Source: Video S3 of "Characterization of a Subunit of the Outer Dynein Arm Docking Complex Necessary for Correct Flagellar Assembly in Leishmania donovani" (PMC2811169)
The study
The authors study LdDC2, the parasite's version of a 70 kDa subunit of the outer dynein arm docking complex, which in the green alga Chlamydomonas anchors the outer dynein arm motors to the flagellar microtubules. They replaced both copies of the gene with drug-resistance markers (neo and pac) in promastigotes, the insect-stage form that normally has a long flagellum, and compared the null mutants with wild type.

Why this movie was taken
It shows live promastigotes of the second independent null mutant clone, Δlddc2n/p-2. Companion movies show wild type (Video S1) and the first clone (Video S2). Single panel, light microscopy, with no fluorescent marker described. The pale straight lines form a grid, probably that of a counting chamber, but the paper does not say. The grid pattern differs between the first and last frames, so the field may have been shifted. Frame interval, magnification and scale are not given.

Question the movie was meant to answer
How do promastigotes without LdDC2 move, if at all, within the field of view?

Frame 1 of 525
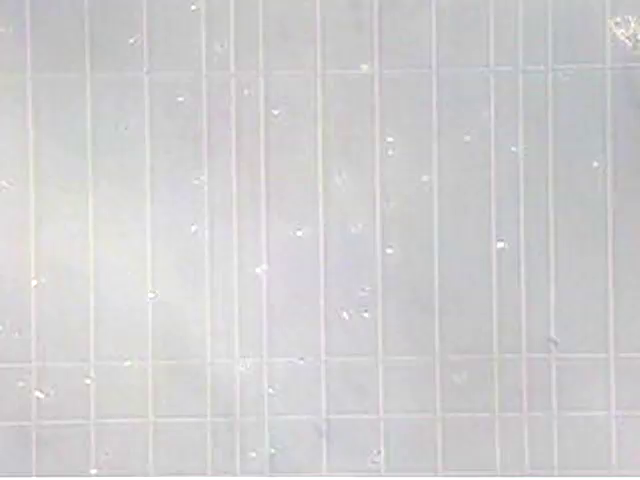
The scattered cells are live *Leishmania donovani* promastigotes, the sand-fly stage. A normal promastigote is slender and swims with one flagellum at its anterior end. Dynein motors slide the nine outer microtubule doublets of the flagellum past one another, and regulated sliding becomes bending. In related trypanosomatids, waves that start at the tip and run to the base pull the cell forward, flagellum first, and outer dynein arms help set beat frequency and the tip-to-base wave.

In *Chlamydomonas*, the docking complex anchors those outer arms to the doublets. These parasites lack LdDC2, their version of one docking subunit, so the arms are probably missing or poorly attached. The experiment asks whether the remaining machinery, including inner arms, can still propel the cell.

At the start, the mutants are sparse and mostly single, with a few close pairs that could be dividing cells or chance neighbours. Many appear as compact, refractile bodies rather than obvious slender cells, but at this resolution neither body shape nor flagella can be judged reliably. Fainter, blurred cells probably lie at other depths, and a dense mass at one edge may be clumped cells or debris. One frame cannot reveal swimming, so motility remains open; sustained, independently directed paths would show propulsion, whereas shared displacement would suggest fluid flow or stage movement.

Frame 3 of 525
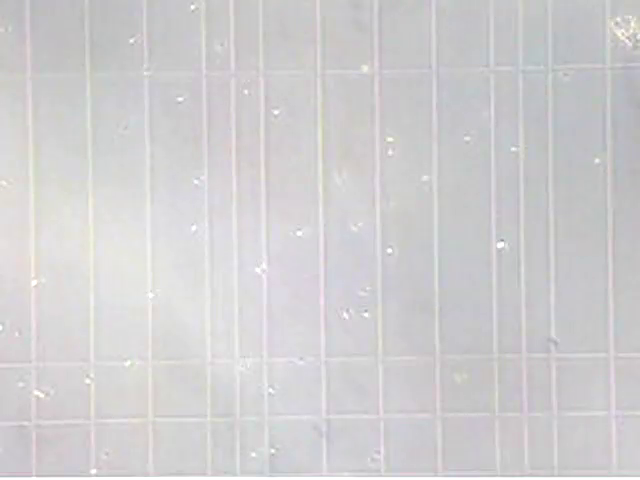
Nearly all the mutant promastigotes stay in place over these two frame intervals, with no swimming track visible. Neighbouring cells keep their spacing relative to one another and to the grid, so neither bulk flow nor stage movement is carrying them noticeably.

One small cell near the edge, below the dense mass, is a possible exception. It shifts by about its own apparent width or less while its neighbours hold still. A weak flagellar stroke could do this, but so could Brownian jostling, and one small step cannot separate them. A few other cells change brightness or outline without travelling, which may reflect slight rocking or focus but is close to the flicker between frames.

The stillness fits weak or absent propulsion, as expected if outer arms are poorly anchored. However, the interval is very short and of unknown duration, and flagella are unresolved, so slow swimming or beating in place remains possible.

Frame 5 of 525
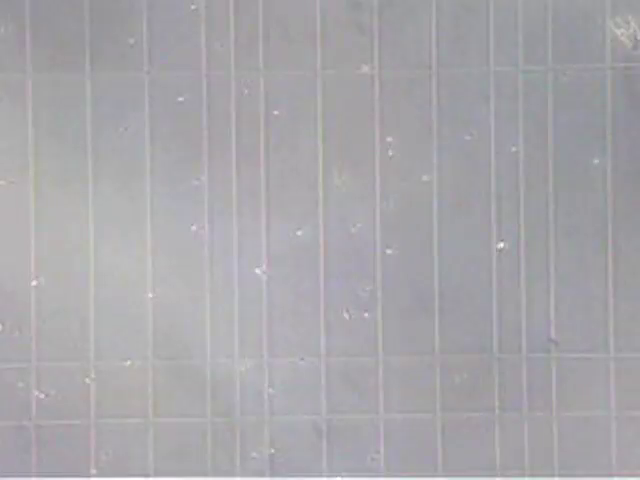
The mutant promastigotes still make no visible headway: single cells and close pairs alike keep their places relative to one another and to the grid. The small cell below the dense mass, flagged earlier as a possible mover, has at most a barely detectable further shift, so its earlier step has not become a swimming track and Brownian jostling remains a sufficient explanation.

The whole field darkens at once, so the fading of many cells reflects illumination or exposure rather than a change in the parasites. One cell at the edge of the field looks more drawn out than before, perhaps because it tilted or rolled, but the simultaneous loss of contrast makes this unreliable.

The result still fits weak or absent propulsion without LdDC2, but adds little because the interval is so short. It cannot distinguish a paralysed flagellum from one that beats without effective thrust, or from slow swimming.

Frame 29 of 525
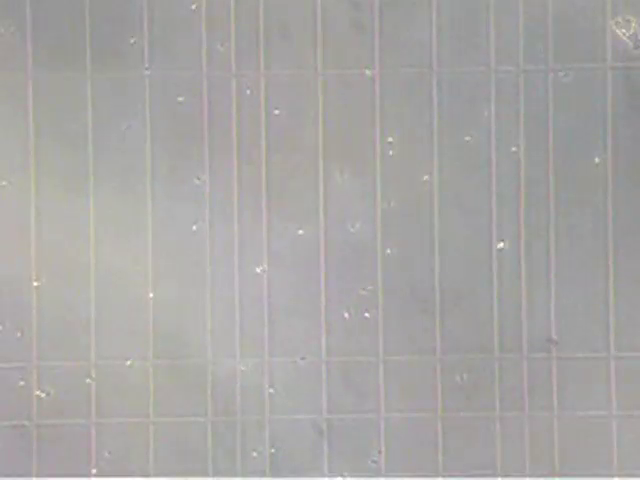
The null mutants still swim nowhere, but one of them is visibly active: the small cell near the edge, below the dense mass, rocks back and forth about every six to seven frames, roughly four times in this interval. Each swing covers about half to one apparent width, and the cell returns to the same spot while its neighbours hold still. Brownian jostling would not keep such a regular beat, so a flagellum is probably bending in place and swinging its anchored or poorly propelled cell body. The true beat could be faster than the frames can follow.

In *Leishmania mexicana*, cells missing outer arm motors can still beat, but with less periodic, low-frequency motion (PMC12637542, a preprint). Slow rocking here would fit remaining inner arms working without properly anchored outer arms.

Other single cells and close pairs keep their positions relative to each other and the grid. One cell lying on a grid line shifts by about half its own width, which rocking, jostling or a change in contrast could explain. Adhesion to the chamber could hold cells still, and flagella themselves remain unresolved.

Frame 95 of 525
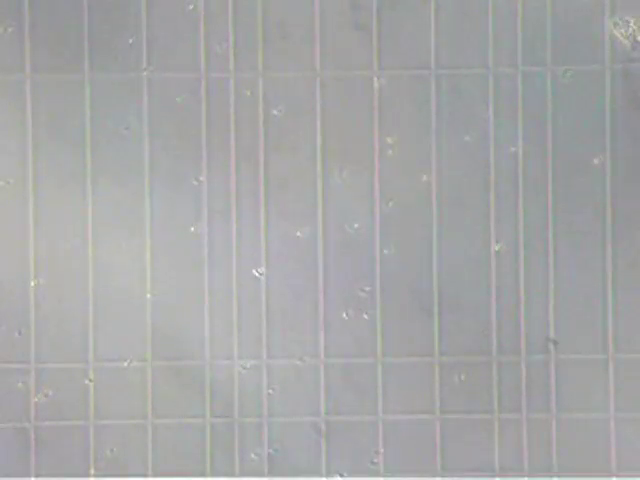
One promastigote now shows limited travel while the rest of the null mutant population makes little or no headway. A cell beside a crossing of two grid lines moves gradually, in roughly one direction, until it lies on the upright line, a displacement of nearly two of its own widths. Its neighbours keep their places relative to the grid. It is probably the grid-line cell that shifted slightly before, now moving too persistently for jostling. Weak flagellar thrust, perhaps from inner arm dyneins, could explain this, but very local drift could too. The small cell below the dense mass goes on rocking in place, about ten more times, without getting anywhere.

The grid sharpens as many bright cells become faint rings or crescents and some blurred ones become clearer, so this is a focus change, not rounding or swelling. It indicates that the mutants sit at several depths. Because they stay put across those depths, sticking to one chamber surface is less likely to explain all the immobility, and weak propulsion without LdDC2 gains support. Flagella remain unresolved, but one cell that rocks without travelling shows that beating in place probably accounts for some of the stillness.

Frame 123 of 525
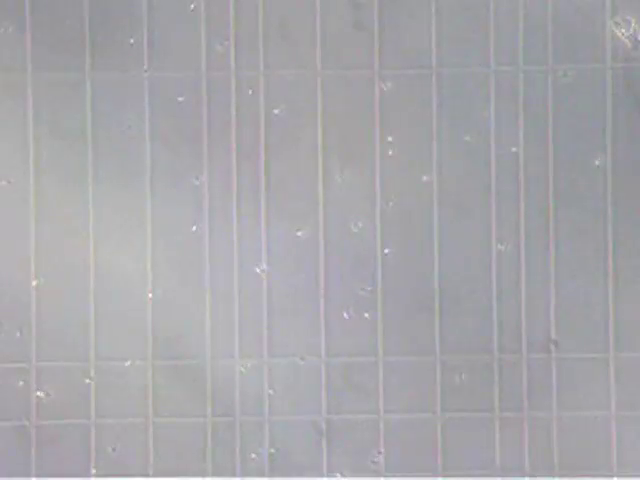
Most of the null mutant promastigotes still generate no visible headway, while one creeps and another rocks. The cell just below a grid crossing, which lay on the upright line at the start and is probably the earlier mover, creeps off it by about one body width. The small cell near the far edge swings to and fro four or five times, by about half its width, and ends where it began. Nearby cells hold their places against the grid, so bulk flow is unlikely to explain either behaviour.

The slow creep could come from residual flagellar bending, perhaps driven by inner arm dyneins, although very local drift would look similar. The rhythmic rocking is harder to explain without a beating flagellum. Neither resembles the sustained runs of healthy promastigotes, so severely weakened propulsion without LdDC2 remains the best reading.

Several cells sharpen into bright points late in the interval while parts of the grid fade; that is probably refocusing, not rounding up. Flagella remain unresolved.

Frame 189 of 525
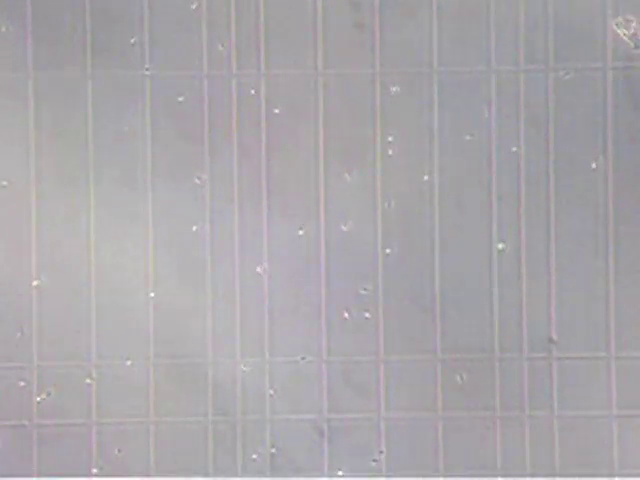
A null mutant suddenly becomes active without swimming away: in the central column of the grid, a blurred promastigote swings out sideways by about one and a half of its apparent widths and returns to its starting place, all within some twenty frames. It then swings out again and is still displaced at the end. The first excursion follows a loop rather than a straight line. Nearby sharp cells hold still, so stage movement and general flow do not explain it, and such fast, returning motion is unlike diffusion. Probably its flagellum turns or sweeps the body about a point without effective forward thrust. In *Leishmania*, asymmetric base-to-tip beats rotate the cell, whereas symmetric tip-to-base beats drive it forward (PMC7595685).

The promastigote below the upper grid crossing keeps creeping away from the upright line, by about one more apparent width, mostly early in the interval. The cell near the far edge keeps rocking rhythmically, about ten times, while its resting position shifts slightly away from its line.

Most others make no headway. Flagella remain unresolved, and the loss of LdDC2 still fits weak propulsion, but at least these cells are not simply paralysed.

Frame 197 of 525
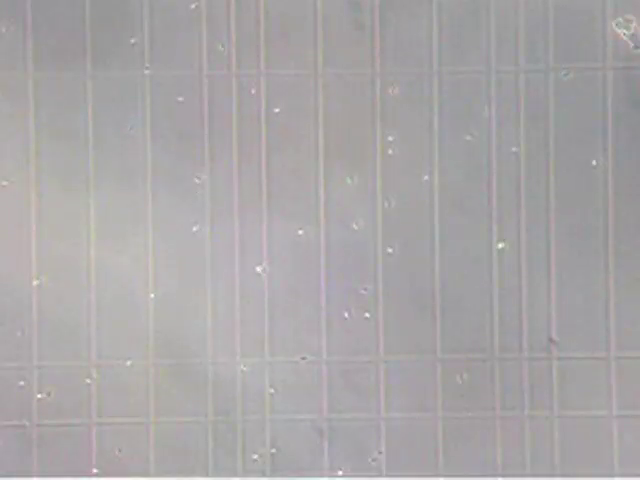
The blurred promastigote in the central column now swings back to where it started, so its rapid step is the return half of its second excursion and not the start of a swim. It covers roughly one of its apparent widths in only eight frames, in steps of similar direction. Its outline changes from a double spot to a ring or crescent, so it may also be rolling, tilting or changing depth.

A flagellum that turns or sweeps the body, probably bent by inner arm dyneins, could drive the cell out and back without carrying it away. However, the defocused cell just above it drifts slightly the same way, so weak flow at that depth remains possible for part of this step. The sharper cells below it and the close pair across the next line stay put, arguing against flow through the whole field.

The creeper near the upper grid crossing barely advances over this short interval, and the cell near the far edge completes about one more rock. Most of the population still makes no headway. Motion that is briefly quick but returns to its origin fits loss of effective thrust without LdDC2 better than complete paralysis.

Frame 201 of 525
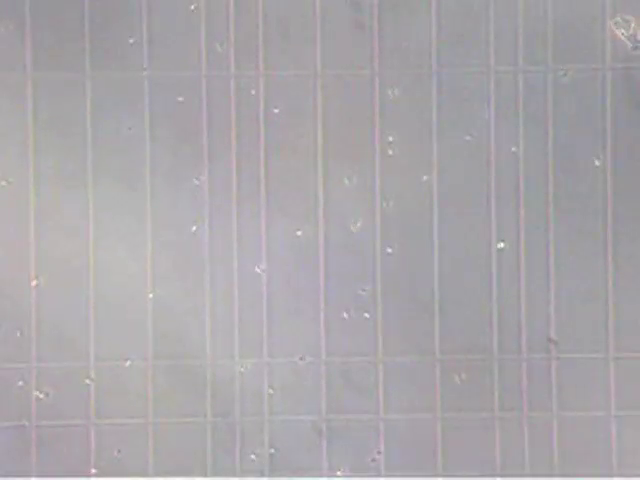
The null mutants make almost no headway over these four frame intervals, and the blurred central cell, now back at its starting place, stops. It keeps its position against the grid while its outline shifts only slightly, so its burst of swinging was an episode of activity that ended without net travel. Intermittent, poorly directed flagellar bending could produce that.

The promastigote near the far edge of the grid moves toward the adjacent upright line by about half its apparent width. Cells and grid lines together jitter slightly, but not enough to explain this shift. It is the cell that has been rocking, and the step brings it back to its usual resting place, so it is better read as part of that motion than as the start of travel.

Other cells split into paired arcs or fade in place, as expected from small changes in focus. Severely weakened propulsion without LdDC2 still fits best, with some flagella probably active but unproductive.

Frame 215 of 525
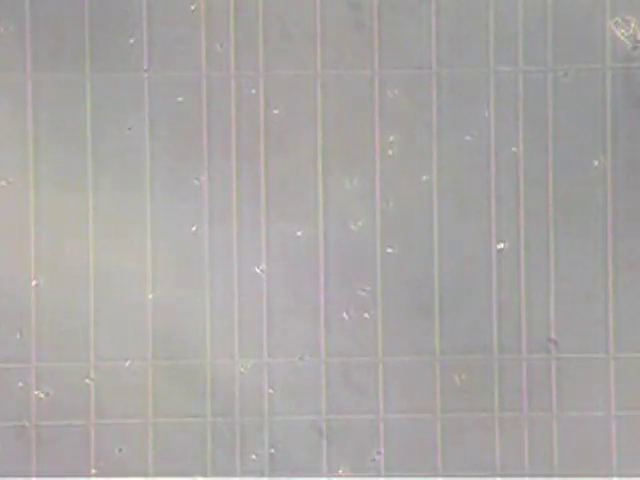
The null mutants still gain no ground, and the promastigote near the far edge goes on rocking in place. It swings back and forth about twice, by roughly half its own width, and ends no closer to the upright line. Brownian motion would not keep the same six- to seven-frame rhythm that this cell has shown from early in the movie, so a feebly or unproductively beating flagellum is the more likely cause, although the flagellum itself is not seen.

The blurred central cell that swung out and back before now stays put. The defocused cell above it shifts by a fraction of its width, too little to tell thrust from local drift. Sharper neighbours, including the close pair below, hold their places against the grid. Motion that reverses or stalls instead of accumulating fits flagella that produce little effective thrust without LdDC2.

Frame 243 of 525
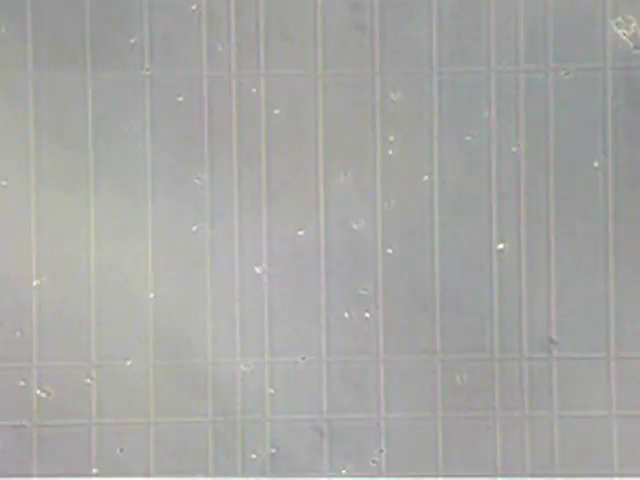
Null mutant propulsion remains feeble, and the main movement in the central column is another return. The defocused cell above the former swinging cell, which had drifted slowly aside, moves diagonally back toward the upright line on its other side by about one apparent width, mostly in about a dozen frames, and settles near its old place. Going out slowly and coming back faster gives no net travel. A flagellum tilting or turning the body could do this, but local flow at its depth could too.

The cell just below it stays put, as do sharper cells nearby, while the creeper higher in the field, below the grid crossing, edges a little the other way. That mismatch makes one shared current unlikely. The cell near the far edge keeps its regular rock, and no cell starts a sustained swim.

Several bright arcs become compact points or rings in place, as expected from refocusing rather than a change in cell shape. Severely reduced thrust without LdDC2 still fits best.

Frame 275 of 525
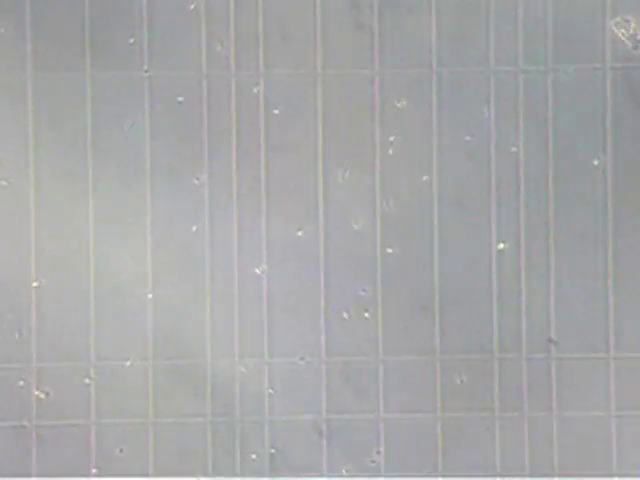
The null mutants still make almost no headway, but the long-lived creeper gains speed. This defocused promastigote, above the close pair and across the upright line from the former central mover, is the one that left the upper grid crossing. It travels diagonally toward the pair and away from the line by about one apparent width, in small steps that add up rather than reverse. Both cells of the pair hold their places, so stage movement does not explain it. Its path over the movie is now too long and too consistent in direction for diffusion; residual bending, perhaps from inner arm dyneins, or local flow at its depth are the remaining choices.

The cell above the former central mover, back at its old place, barely shifts now, and the former mover also stays put. The cell near the far edge still rocks about every seven frames.

Several of the active cells are defocused, probably suspended off the grid surface, so contact with that surface may still hold some of the sharper cells. Other defocused cells are equally still, however, which keeps weak propulsion without LdDC2 the best reading. Flagella remain unresolved.

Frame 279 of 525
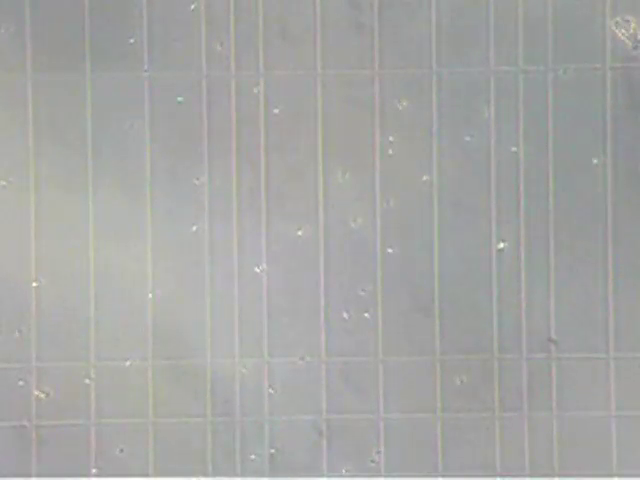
The null mutants make almost no measurable headway over these four frame intervals. The creeping defocused promastigote above the close pair advances by only a fraction of its width, which is no slower than its recent pace, so its slow progress has not stopped. The interval is simply too short to show more, and it does not separate weak thrust from local flow.

Elsewhere, blurred cells shift by no more than a small fraction of their apparent width as crescent outlines become more compact. Slight rolling or a change of depth could produce that, but so could flicker in a defocused image; it is not evidence of swimming. The rocking cell near the far edge has time for only about half a swing. Sharp and blurred cells alike otherwise hold their places, which still fits severely weakened propulsion without LdDC2.

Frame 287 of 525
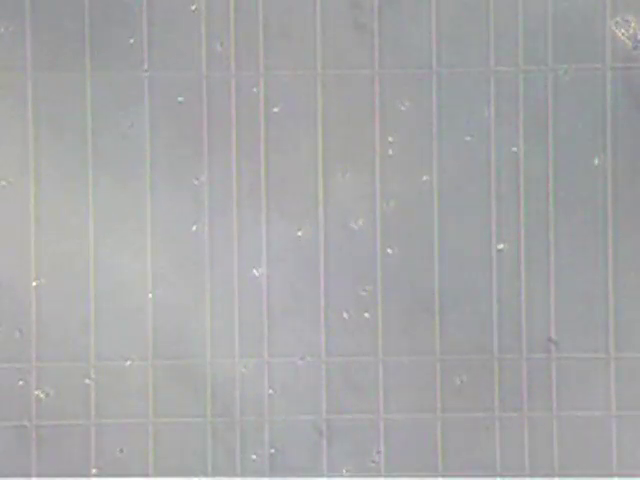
The null mutants still produce no swimming run, but a promastigote or tight cluster beside an upright line, left of the column holding the blurred cells, twitches rapidly. Its group of bright spots lurches to and fro and rearranges within two or three frames at a time, and ends slightly clear of the line, by roughly half its apparent width or less. Such twitches come in bouts while nearby cells stay still, so focus or stage movement is unlikely. A flagellum jerking a body that cannot get away fits better than Brownian tumbling, which should be gentle for a cluster this size. It does not travel.

Several defocused cells shift by about a tenth of their width in broadly the same direction, too little to distinguish weak flow from a focus effect. The creeper above the close pair moves farther than they do, at the pace it already had, so such a shared shift cannot account for all of its progress. Severely reduced thrust without LdDC2 remains the best reading, with some flagella probably beating unproductively.

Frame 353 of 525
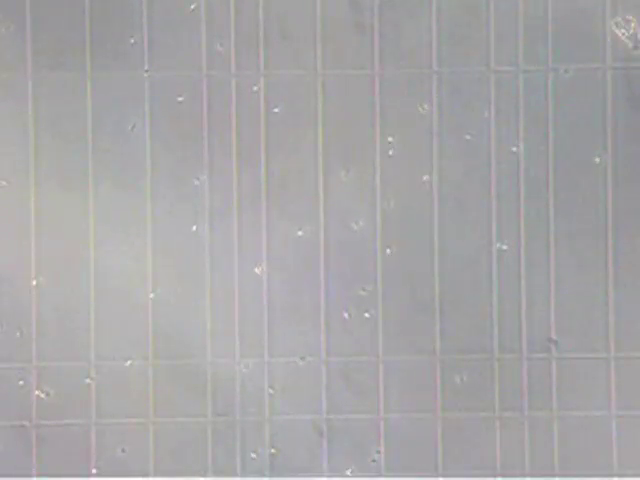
One null mutant promastigote makes slow but sustained headway while the rest of the population gains no ground. It is the long-lived creeper: high in the grid, above and to the right of the vertically stacked pair, it advances toward the next upright line by nearly two of its apparent widths. Its steps accumulate at a fairly even pace without reversing, which makes Brownian jostling a poor explanation.

Other blurred cells, including the former central mover and the one above the lower close pair, keep their places. A shared flow therefore does not readily explain this track, though very local drift at the cell's own depth would look equally smooth. Residual flagellar bending, perhaps from inner arm dyneins, is plausible. The cell near the far edge, by contrast, rocks about ten times and goes nowhere.

The mover's double outline becomes a more compact ring, so it may be rolling or changing depth. Even this track is slow. In the companion wild-type movie, clear swimmers cover grid squares several times faster per frame, so severely weakened propulsion without LdDC2 still fits if both movies share a frame rate.

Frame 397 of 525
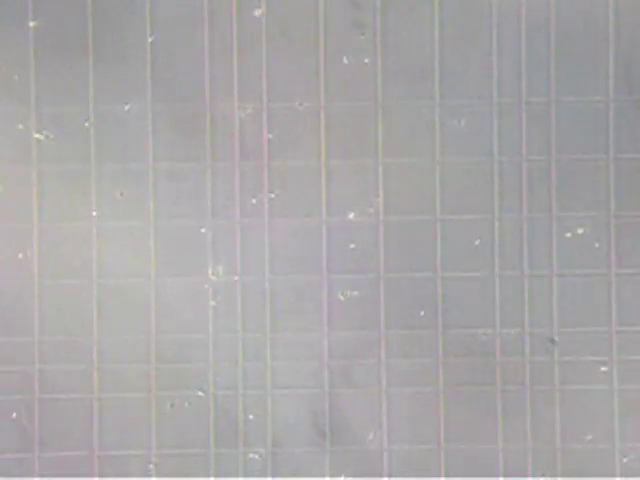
The null mutants still swim very little, and the large movement across the field is not theirs. Late in the interval, single cells, the close pair, the blurred cell above it and the cross lines all travel the same way by the same distance, so the stage or chamber was moved. The upright lines look unchanged only because the shift runs along them. Sharp and blurred cells keep their spacing through it, to within about a cell width, so neither independent swimming nor strong flow rearranges them.

Before the shift, most promastigotes hold their places. The slow mover high in the grid appears to creep on by roughly one more apparent width until it reaches the upright line, then leaves view. That persistence favours weak residual thrust, probably from inner arm dyneins, though local drift still fits.

The shift brings other mutants into view, single and in small groups that could be dividing cells or clumps. Their motility cannot be judged yet because the field is moving, and flagella remain unresolved.

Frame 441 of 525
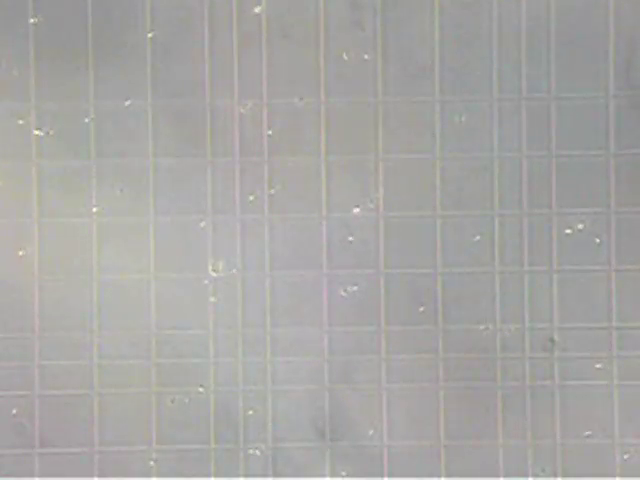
Nearly all the null mutant promastigotes still fail to swim, now including the cells newly brought into view. After a small residual stage movement early on, which carries cells and cross lines together, most single cells and groups keep their places against the grid.

Two promastigotes depart from this pattern. A bright one in the central column, near a cross line and above another single cell and a close pair, creeps away from one upright line toward the next by roughly half its apparent width, gradually. The single cell just below does not follow. Near the far edge, another promastigote wobbles vigorously in place: it swings to and fro by about one apparent width, repeatedly and in changing directions, and ends where it began, while a nearby trio stays put. No current would reverse so often, so its flagellum is probably beating without propelling it. It is not the cell that rocked in the first field, which has left the view.

Finding the same rarity of travel in newly visible cells strengthens the case that propulsion is severely weakened without LdDC2. A second cell moving actively in place suggests that some of these flagella beat ineffectively and are not paralysed, although the flagella themselves remain unresolved.

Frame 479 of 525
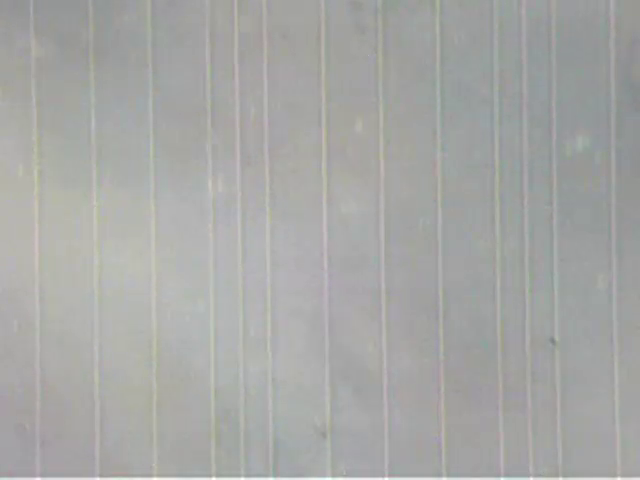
The null mutants again make almost no headway of their own, and the sudden movement at the end is imposed on them. Through most of the interval, single cells, the trio near the far edge and the central clusters keep their places against both sets of lines. The promastigote near the far edge keeps wobbling in place by about its own width, over and over, without leaving its spot, which again suggests a flagellum that moves the body but does not propel it. The bright promastigote that crept before advances by at most a fraction of its width, and the single cell below shifts about as little, mostly the other way. Neither builds a track, so weak intermittent bending and Brownian jostling remain equally good explanations for those two.

The stage or chamber then moves along the upright lines, blurring away the cross lines and drawing cells into short streaks. The trio and the clusters shift by about the same distance and keep their arrangement, so these streaks are not swimming. Cells fading from view here is motion blur, not cells leaving.

Until that shift, this second field repeated the first: severely weakened propulsion without LdDC2, with an occasional cell active in place and flagella still unresolved.

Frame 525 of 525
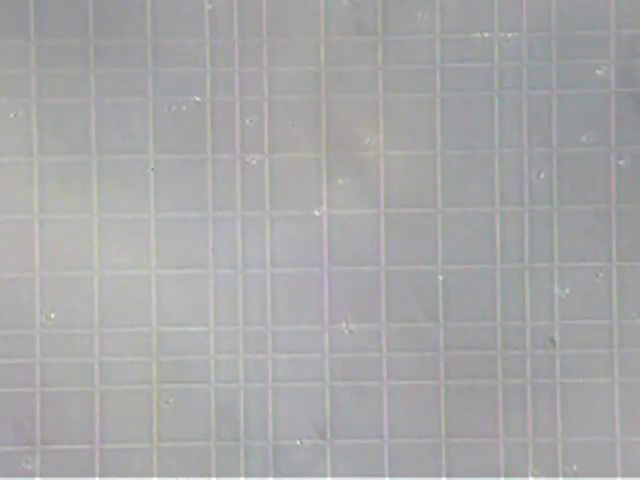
The null mutants end the movie as they began it, with almost no net propulsion, in a third field that partly overlaps the second. The imposed movement is over early in the interval, and from then on singles, small groups and the row of cells along a cross line keep their places against both sets of lines. The bright cell beside the central crossing and the elongated cell or pair two squares below do not advance measurably. The wobbling promastigote of the second field, now near the top, jerks aside by more than its own width within about five frames and swings back over the next few, again with no net travel. Several cells dim or turn from points to arcs in place as the grid sharpens, so focus, not rounding or death, explains that.

Across the three fields only a few cells crept, slowly enough that weak thrust from inner arm dyneins and local drift both remain possible. A few others rocked, twitched or swung in place, which is best explained by flagella that still bend. The rest fit outer arms lost or poorly anchored without LdDC2. Because flagella are never resolved, this movie cannot tell missing or shortened flagella from paralysed ones in the still cells; electron microscopy of the axoneme and restoring the gene would test the mechanism.

